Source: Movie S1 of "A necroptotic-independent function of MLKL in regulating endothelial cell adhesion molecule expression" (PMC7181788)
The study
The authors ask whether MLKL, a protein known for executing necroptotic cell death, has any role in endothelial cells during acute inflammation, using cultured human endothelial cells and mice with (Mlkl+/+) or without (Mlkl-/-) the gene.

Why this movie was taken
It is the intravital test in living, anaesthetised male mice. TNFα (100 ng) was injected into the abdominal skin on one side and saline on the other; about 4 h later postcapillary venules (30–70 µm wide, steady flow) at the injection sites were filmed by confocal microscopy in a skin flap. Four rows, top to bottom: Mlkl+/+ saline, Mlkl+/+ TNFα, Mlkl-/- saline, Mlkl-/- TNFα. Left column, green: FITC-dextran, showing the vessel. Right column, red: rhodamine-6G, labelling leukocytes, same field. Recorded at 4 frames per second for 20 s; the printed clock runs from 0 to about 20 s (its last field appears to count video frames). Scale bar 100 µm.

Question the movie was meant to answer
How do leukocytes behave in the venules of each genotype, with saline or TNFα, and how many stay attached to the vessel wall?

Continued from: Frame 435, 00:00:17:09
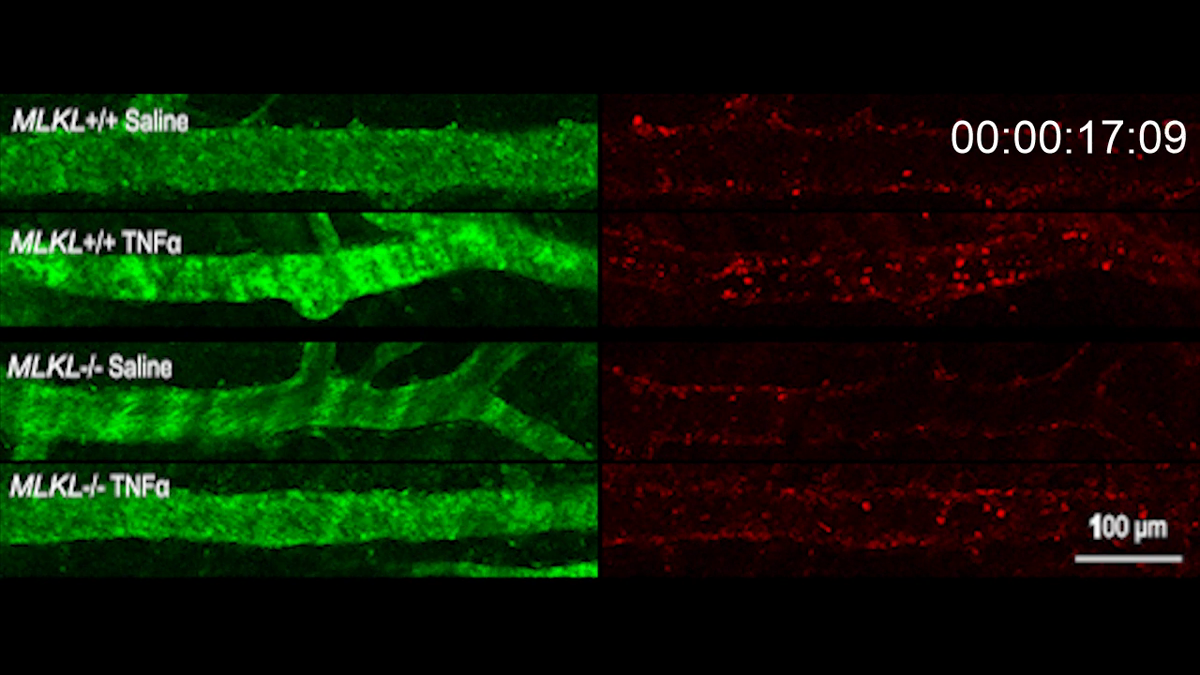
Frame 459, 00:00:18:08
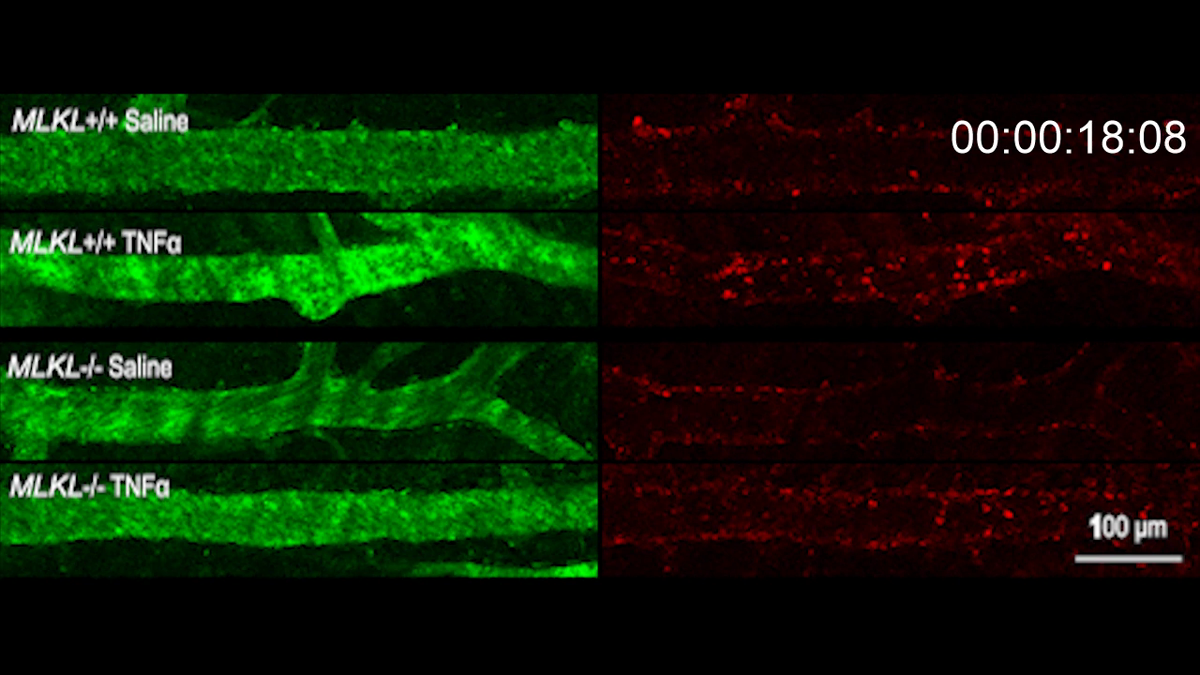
Most leukocytes in the Mlkl+/+ TNFα venule stay bound through an eighteenth second: both clusters keep their sites while the fine dextran grain around them is renewed, and the bend cell moves only about a micrometre. The side vessel continues as a darker strip partway across this lumen. It may overlie the venule, or deliver a stream rich in red cells. Small brightness changes within the clusters therefore do not show recruitment or loss.

In the Mlkl-/- TNFα venule, the most prominent isolated cell dims somewhat but rolls on, by about 6 µm. Another, which had been creeping by only a micrometre or two a second, now stretches along the flow and shifts about 8 µm, as a cell does when its rear bonds give way. A third advances about 10 µm, while one neighbour remains fixed. Attachment there remains sparse and is loosening for some cells.

The Mlkl+/+ saline luminal cell rolls about 7 µm past a stationary wall cell. In the Mlkl-/- saline venule, a leukocyte slides about 15 µm along the upper wall toward the downstream end, with another roughly 90 µm behind it; no leukocyte cluster forms. The last third repeats one exposure.

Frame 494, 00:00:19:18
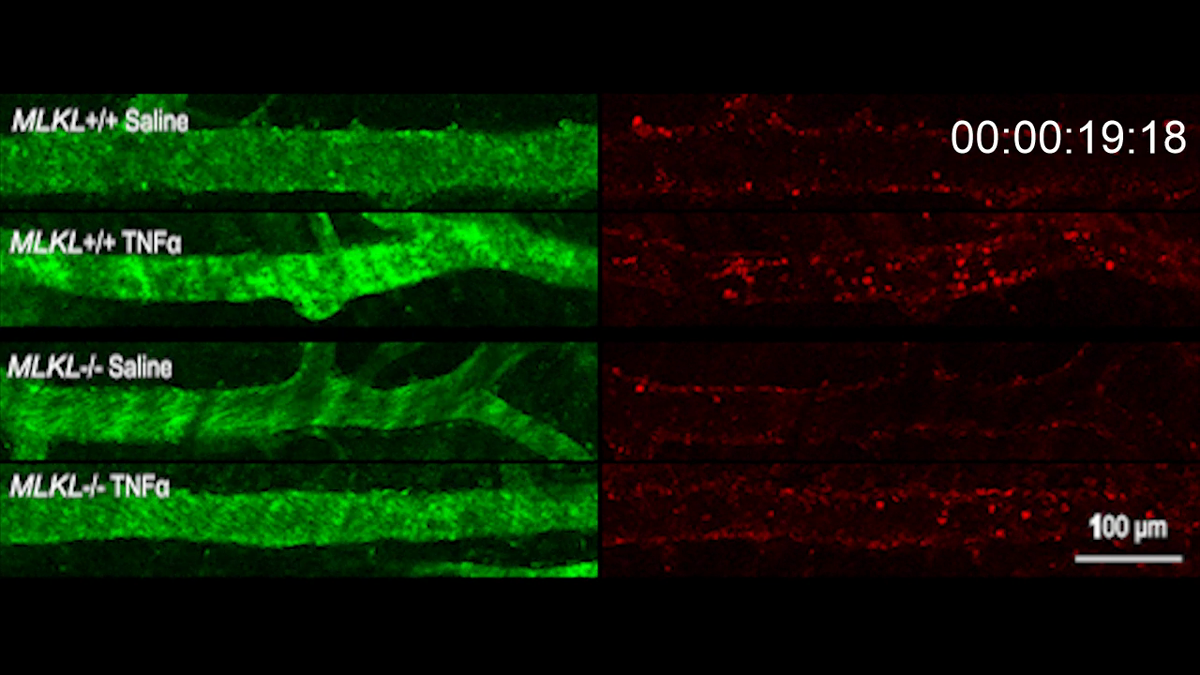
Most leukocytes in the Mlkl+/+ TNFα venule stay bound to the end of the recording. Both clusters keep their sites, and many of their cells lie within a few micrometres of where they began after nearly 20 s of flow, making integrin-mediated arrest the best explanation. The bend cell is an exception: it has stayed on the wall but crept about 20 µm downstream, roughly 1 µm/s, so it rolls very slowly. The number of cells between the clusters has not clearly changed.

In the Mlkl+/+ saline venule, the luminal cell speeds up, rolling about 20 µm in 1.7 s with its dextran-channel spot past a stationary wall cell; its recent slowing was therefore not the start of arrest. In the Mlkl-/- TNFα venule, the cell that had stretched breaks forward by about 15 µm, two others advance about 8 and 11 µm, and one still does not move, so rolling and sparse firm attachment coexist. In the Mlkl-/- saline venule, one leukocyte rolls about 25 µm along the upper wall to the downstream end and another follows it by more than 30 µm; no cluster forms.

In these venules, losing MLKL goes with fewer held cells, not absent rolling. One venule per condition cannot establish this generally or locate the defect in endothelium rather than leukocytes.

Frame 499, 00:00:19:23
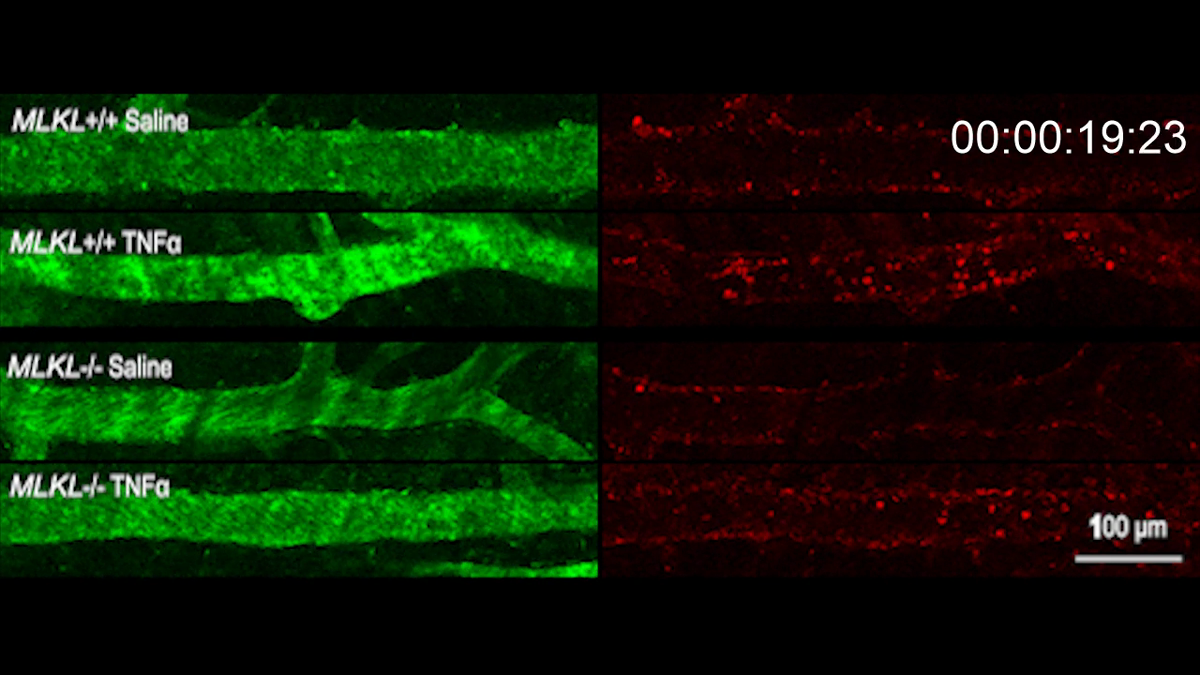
None of the four venules changes visibly in these last 0.2 s. The rolling cell in the Mlkl+/+ saline venule and the FITC-dextran mottling are as still as the TNFα-treated clusters, so this is most likely the final exposure held on screen. It shows neither arrest nor stopped flow.

The conclusion therefore rests on the preceding seconds. Both TNFα-treated venules held some leukocytes against flow, but the Mlkl+/+ venule held many in persistent clusters, whereas the Mlkl-/- venule held few, with others rolling slowly. Fewer held cells could mean that endothelium lacking MLKL displays less E-selectin, ICAM-1 or VCAM-1, or that leukocytes lacking it activate their integrins poorly; the movie measures none of these. No venule showed obvious dextran leakage or vessel-wall breakdown, so nothing here required endothelial necroptosis, although death of single cells would be invisible with these labels.

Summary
TNFα makes venular endothelium display selectins, which slow leukocytes into rolling, and integrin ligands, which arrest them. The fine dextran grain was renewed in every new exposure, so all four venules were flowing; broad dark bands stayed fixed and are probably overlying tissue. In the Mlkl+/+ saline venule, one cell rolled about 150 µm over the whole film (7.8 µm/s, unevenly), a second about 125 µm along the lower wall, and a third left the field; none arrested. In the Mlkl+/+ TNFα venule, leukocytes occupied two clusters from 0 to 20 s, most moving less than 4 µm, with no clear change in number. The Mlkl-/- TNFα venule held scattered cells: at least one stayed fixed throughout, while three prominent ones rolled 54–64 µm. The Mlkl-/- saline venule carried a train of leukocytes entering from a side branch and rolling at roughly 10–20 µm/s, with pauses of a few seconds but no lasting capture.

The bend cell in the Mlkl+/+ TNFα venule was visible throughout and crept about 20 µm, so it rolled at about 1 µm/s instead of holding. Several others there crept 7–17 µm.

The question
The movie answers partly. Counting bright cells followed for at least 15 s that moved less than 30 µm, across each whole vessel width, gave 6 in Mlkl+/+ saline, 23 in Mlkl+/+ TNFα, 6 in Mlkl-/- saline and 11 in Mlkl-/- TNFα, or about 1.8, 5.5, 1.5 and 2.5 per 100 µm. TNFα-induced retention is therefore clear with MLKL and weak without it, while rolling persists in every venule, as expected if MLKL supports adhesion. These counts depend on the brightness threshold: with a lower one the gap narrows, because faint fixed spots lining every wall, possibly endothelium or platelets, are included. There is one venue of measurement per condition, a single venule; display scaling may differ between rows, and 20 s is shorter than the 30 s often used to define adhesion (PMC4227035, PMC3919751). Whole-body deletion cannot assign the defect to endothelium; bone-marrow chimeras or endothelial-specific deletion could.

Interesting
First, tracked rolling was slower with TNFα in both genotypes: about 10–20 µm/s in Mlkl-/- saline, 6–9 in Mlkl+/+ saline, 1–3 for the main Mlkl-/- TNFα cells, and 0.4–1 for the creeping Mlkl+/+ TNFα cells. E-selectin slows rolling in other venules (PMC3919751), and integrins binding their ligands slow it further (PMC8417109). TNFα may thus still induce E-selectin without MLKL while the integrin-dependent step weakens. Confidence is low to moderate, given few cells and unknown shear. Test: many tracked cells, flow measurements, selectin and ICAM-1/VCAM-1 antibody staining, and selectin or integrin blockade.

Second, Mlkl+/+ TNFα leukocytes gather at two sites, one approaching the bend, rather than evenly. Local shear, endothelial patches rich in adhesion molecules, or capture by already bound leukocytes could explain this. The clustering is clear; its cause is not. Test: map flow and surface ICAM-1/VCAM-1 along many venules.

Third, a dextran-channel spot travels with the Mlkl+/+ saline roller, but the same was found for all six other bright leukocytes checked, rolling or nearly still, in three of the venules. Signal bleed-through is therefore more likely than a special phagocyte carrying dextran. Test: single-dye controls.

